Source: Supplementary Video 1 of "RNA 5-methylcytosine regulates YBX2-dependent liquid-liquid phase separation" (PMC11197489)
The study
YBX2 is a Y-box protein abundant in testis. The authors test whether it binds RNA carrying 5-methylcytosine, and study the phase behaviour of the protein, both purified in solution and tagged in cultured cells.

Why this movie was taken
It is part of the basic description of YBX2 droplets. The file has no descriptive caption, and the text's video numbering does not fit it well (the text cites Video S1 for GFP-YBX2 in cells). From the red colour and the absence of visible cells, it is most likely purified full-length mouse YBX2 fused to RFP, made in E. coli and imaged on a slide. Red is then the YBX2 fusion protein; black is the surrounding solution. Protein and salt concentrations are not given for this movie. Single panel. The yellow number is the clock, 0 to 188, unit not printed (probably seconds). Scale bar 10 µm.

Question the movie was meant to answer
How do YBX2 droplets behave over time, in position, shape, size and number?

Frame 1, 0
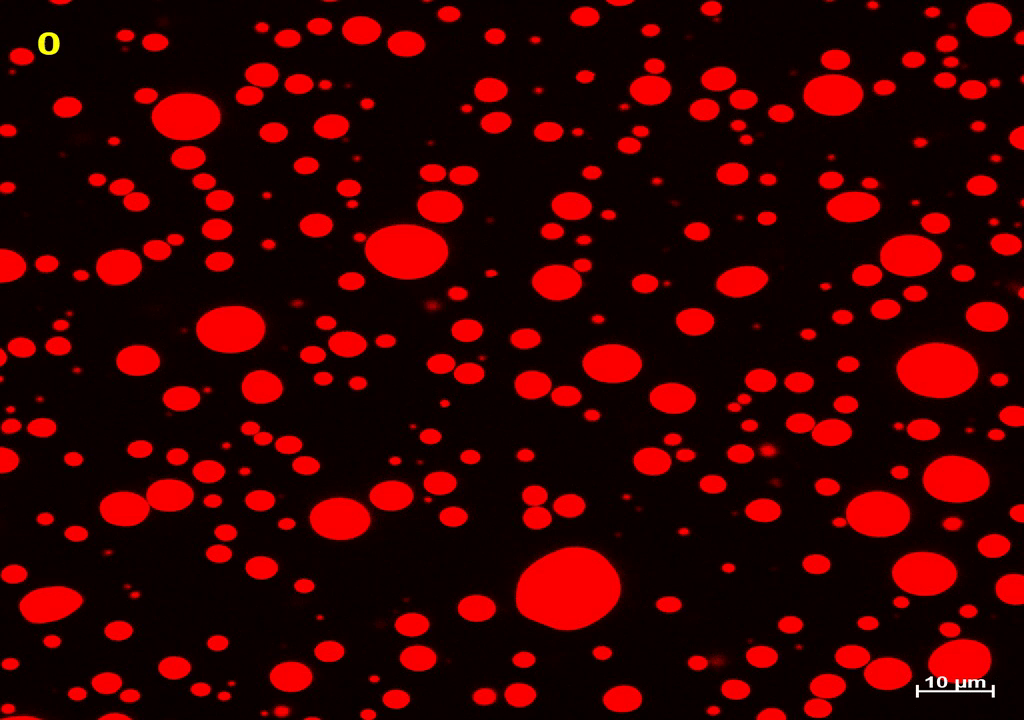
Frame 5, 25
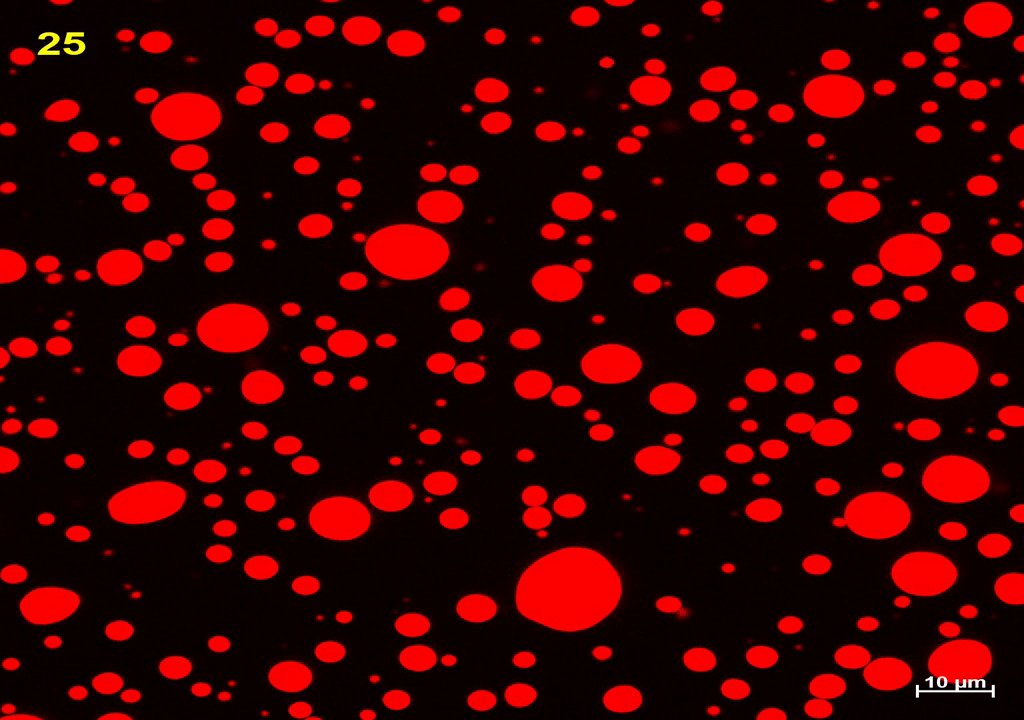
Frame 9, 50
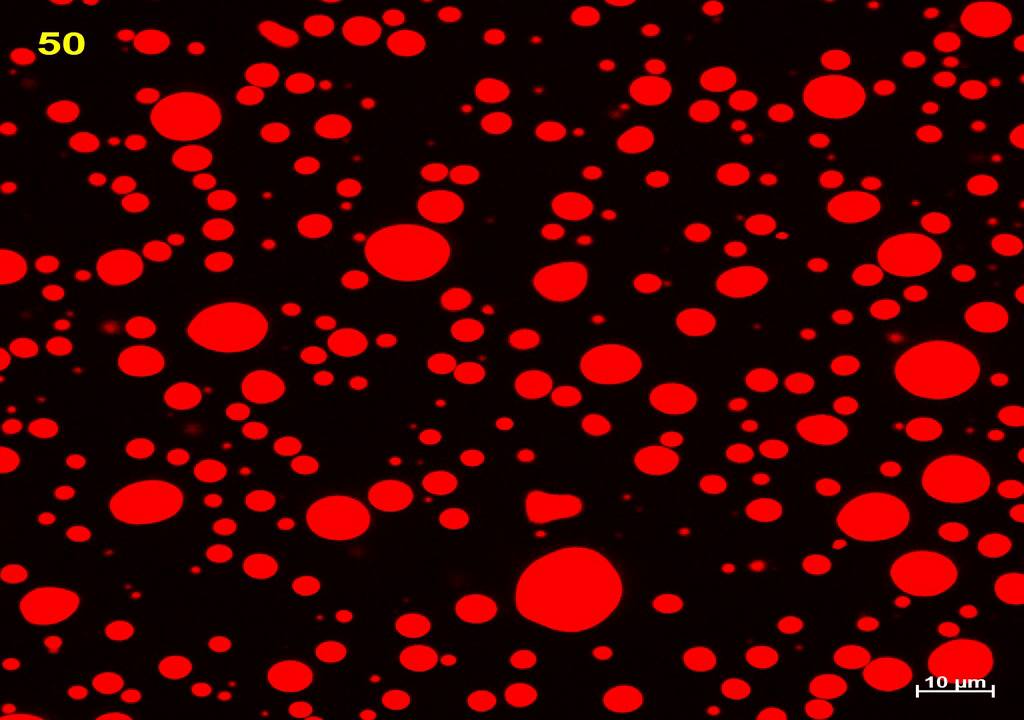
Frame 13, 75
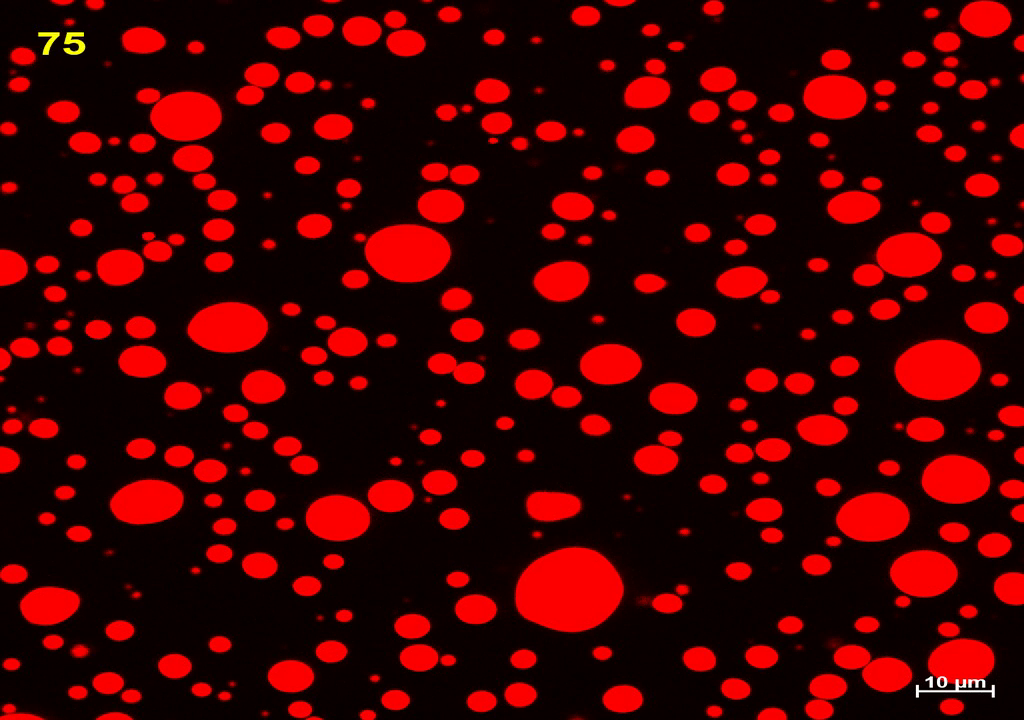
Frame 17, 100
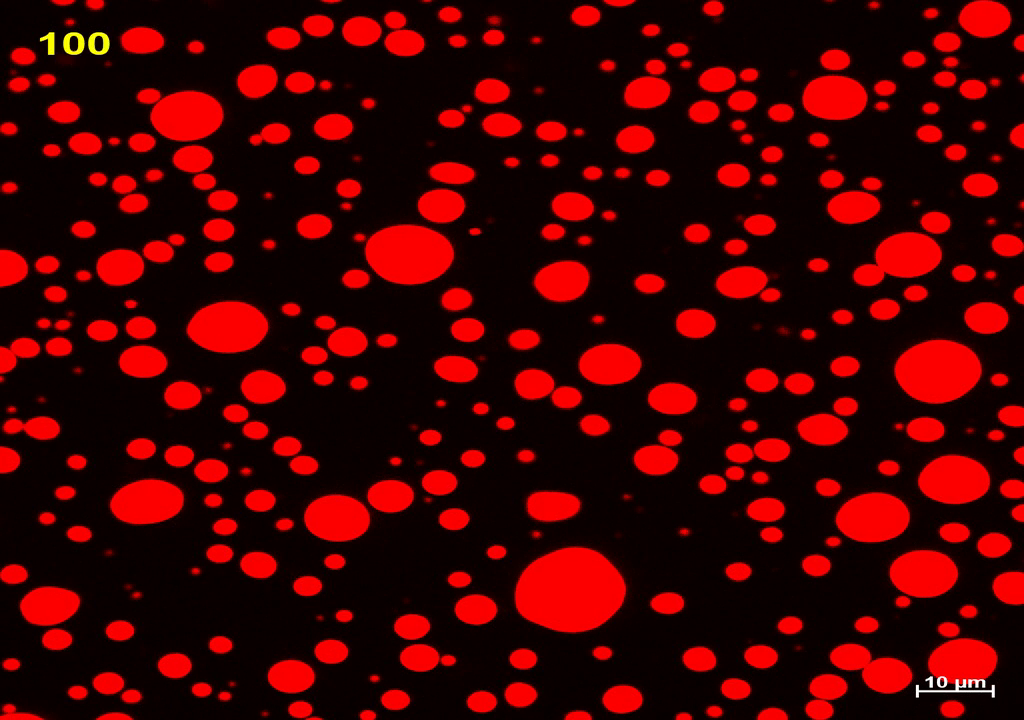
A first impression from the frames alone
Fused droplets keep a footprint of the absorbed partner: a corner or narrow end persists where the smaller droplet sat. The 6 µm droplet had a small neighbour at its upper right until 38. They were joined by a neck at 44, and a corner at that position remains recognisable to 188. The pear's narrow end lies near the outer edge of the former small partner and retracts only slightly over 50 clock units. The three-droplet mass keeps its flat end. A free viscous drop should remove such asymmetry, and the necks themselves vanish within a frame or two, so fluid flows while the outer boundary does not. Inference: the absorbed partner's contact line stays pinned, so the merged droplet records its fusion history. Incomplete mixing of a stiffer partner is an alternative.

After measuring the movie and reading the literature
Merged droplets often keep their absorbed partner's direction
When two YBX2 protein droplets merge, the join smooths out quickly, but in 8 of 13 measured mergers the product stayed stretched along the line that joined the pair, perhaps because its edge sticks to the glass.

The tests that would settle the cause, a z-stack, non-stick glass, fusion in suspension and two-colour mixing, are not available. What follows is a shape measurement in one field, with an inferred cause.

Purified YBX2 droplets merge like liquids, yet many products do not finish becoming round. Of 13 unique fusions scored automatically, nine end more elongated than 90% of unfused droplets, and eight of these point within 20° of the line that joined the pair. Rounding is fast and then about sevenfold slower, in 12 of 13 (p=0.0005). Four of 13 become as round as controls.

The clearest footprint is the 6 µm droplet, measured apart from the 13. It is round at first, takes in a small upper-right neighbour at clock 44, and loses the neck within one frame. Its edge toward the neighbour pulls back about 0.9 µm in that frame, then stays within about 0.1 µm for 22 frames. The corner softens while its tip stays, and by the end is barely beyond the control range. In the three-droplet mass the partner end is fixed for 131 clock units while the other end moves.

The wider claim, that the partner's edge stays pinned, does not hold. Partner ends retract more than big ends (median 0.75 against 0.21 µm). After rounding, five of 13 move 0.1 µm or less and eight retract further. A median 17% of the footprint recedes before the slow-down. Small droplets shrink, so edges can recede. Sticking is therefore partial.

Contact-line friction on glass remains the best reading (about 65%). Unfused droplets move only about 0.022 µm per frame, and the Methods passages describe a glass chamber with no coating. In the paper's Figs 3b and 4c odd outlines persist while bleached wild-type protein recovers almost fully, which argues against a solid interior. The bleached droplet in Fig 3b is itself round, and Fig 4c includes RNA, so bulk viscoelastic arrest stays possible (about 22%). The two cell movies cannot test it.

The paper's text calls the droplets spherical and fluid and, in the passages found, does not discuss retained shapes that its figures show; the Fig S3e images could not be opened. Late, contact-line-limited relaxation of merging drops on solids is known (PMC6189937), and condensate sticking to glass is a recognised artefact (PMC11145189). What is left as new is a YBX2 example. Its practical message is caution: shape relaxation on glass with no stated coating may misjudge how liquid YBX2 is.

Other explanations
1. Bulk viscoelastic or ageing arrest (about 22%). FOR: gives fast-then-slow rounding; simulations yield aspherical arrested fusions (PMC8924231). AGAINST: wild-type FRAP is nearly complete where odd shapes persist, and parts of an outline keep moving outward. FRAP reports molecular exchange, so a slow elastic network is not excluded.

2. Simple viscous drop still relaxing (about 8%). FOR: 4 of 13 become round, 1 of 13 relaxes no slower late than early, and 8 of 13 partner ends still creep inward. AGAINST: the rate falls about 7-fold (medians), with no detectable dependence of late rate on size (rho 0.23, p=0.43, n=14 with one duplicate; weak test).

3. Stiffer partner not mixing (about 3%). FOR: nothing visible; one channel, partly saturated. AGAINST: a bleached hole refills within minutes. Not testable directly without two colours.

4. Display, threshold or optical artefact (about 2%). FOR: the stretch, saturation and threshold-touching are real. AGAINST: the 6 µm case survives correction and four thresholds; unfused droplets are rounder. The other 12-13 events were measured at threshold 128 only.

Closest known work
Nearest: PMC6189937 (opened; review). Same: drops on a solid form a neck while the contact line barely moves, relax to an ellipse, then slowly to a circle, limited by the contact line. Left as new: only that a YBX2 condensate shows this, with direction kept in 8 of 13 fusions and a partner-shaped corner in one clear case.

PMC11145189 (opened): condensate adhesion to and spreading on glass is a known artefact that passivation reduces. No fusion footprint in the passages read.

PMC11480758 (opened): condensates wetting glass, contact-line motion and coalescence measured. No lasting footprint in the passages read.

PMC8924231 (opened): simulated fusion arrested by ageing, aspherical products. Bulk cause.

PMC8612733 (opened): homologue YBX1 merges to a larger spherical droplet in vitro. Opposite endpoint.

PMC13261584 (opened): plant cold-shock-domain protein whose droplets stick without fusing, about 20% FRAP recovery. Gel-like.

PMC8514506 (not opened, listing only): viscoelastic control of fusion.

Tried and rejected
- A first event list counted neighbours that only touch at threshold 128, so it was replaced by a solidity test for true rounding; its footprint-coverage score was discarded.
- One event was counted twice in checks and removed in a check.
- The automatic list missed the 6 µm droplet (the pair touch at threshold 128 in frame 1); it was measured separately and is not among the 13.
- 'The outer boundary does not flow' was rejected: 17% early recession and greater retraction at the partner end than at the big end.
- The Fig S3e image could not be opened.
- All ten searches used; none listed a condensate paper describing this footprint, though the search covers only titles and abstracts.
- Not possible here: z-profile, coated glass, suspension fusion, two-colour mixing.

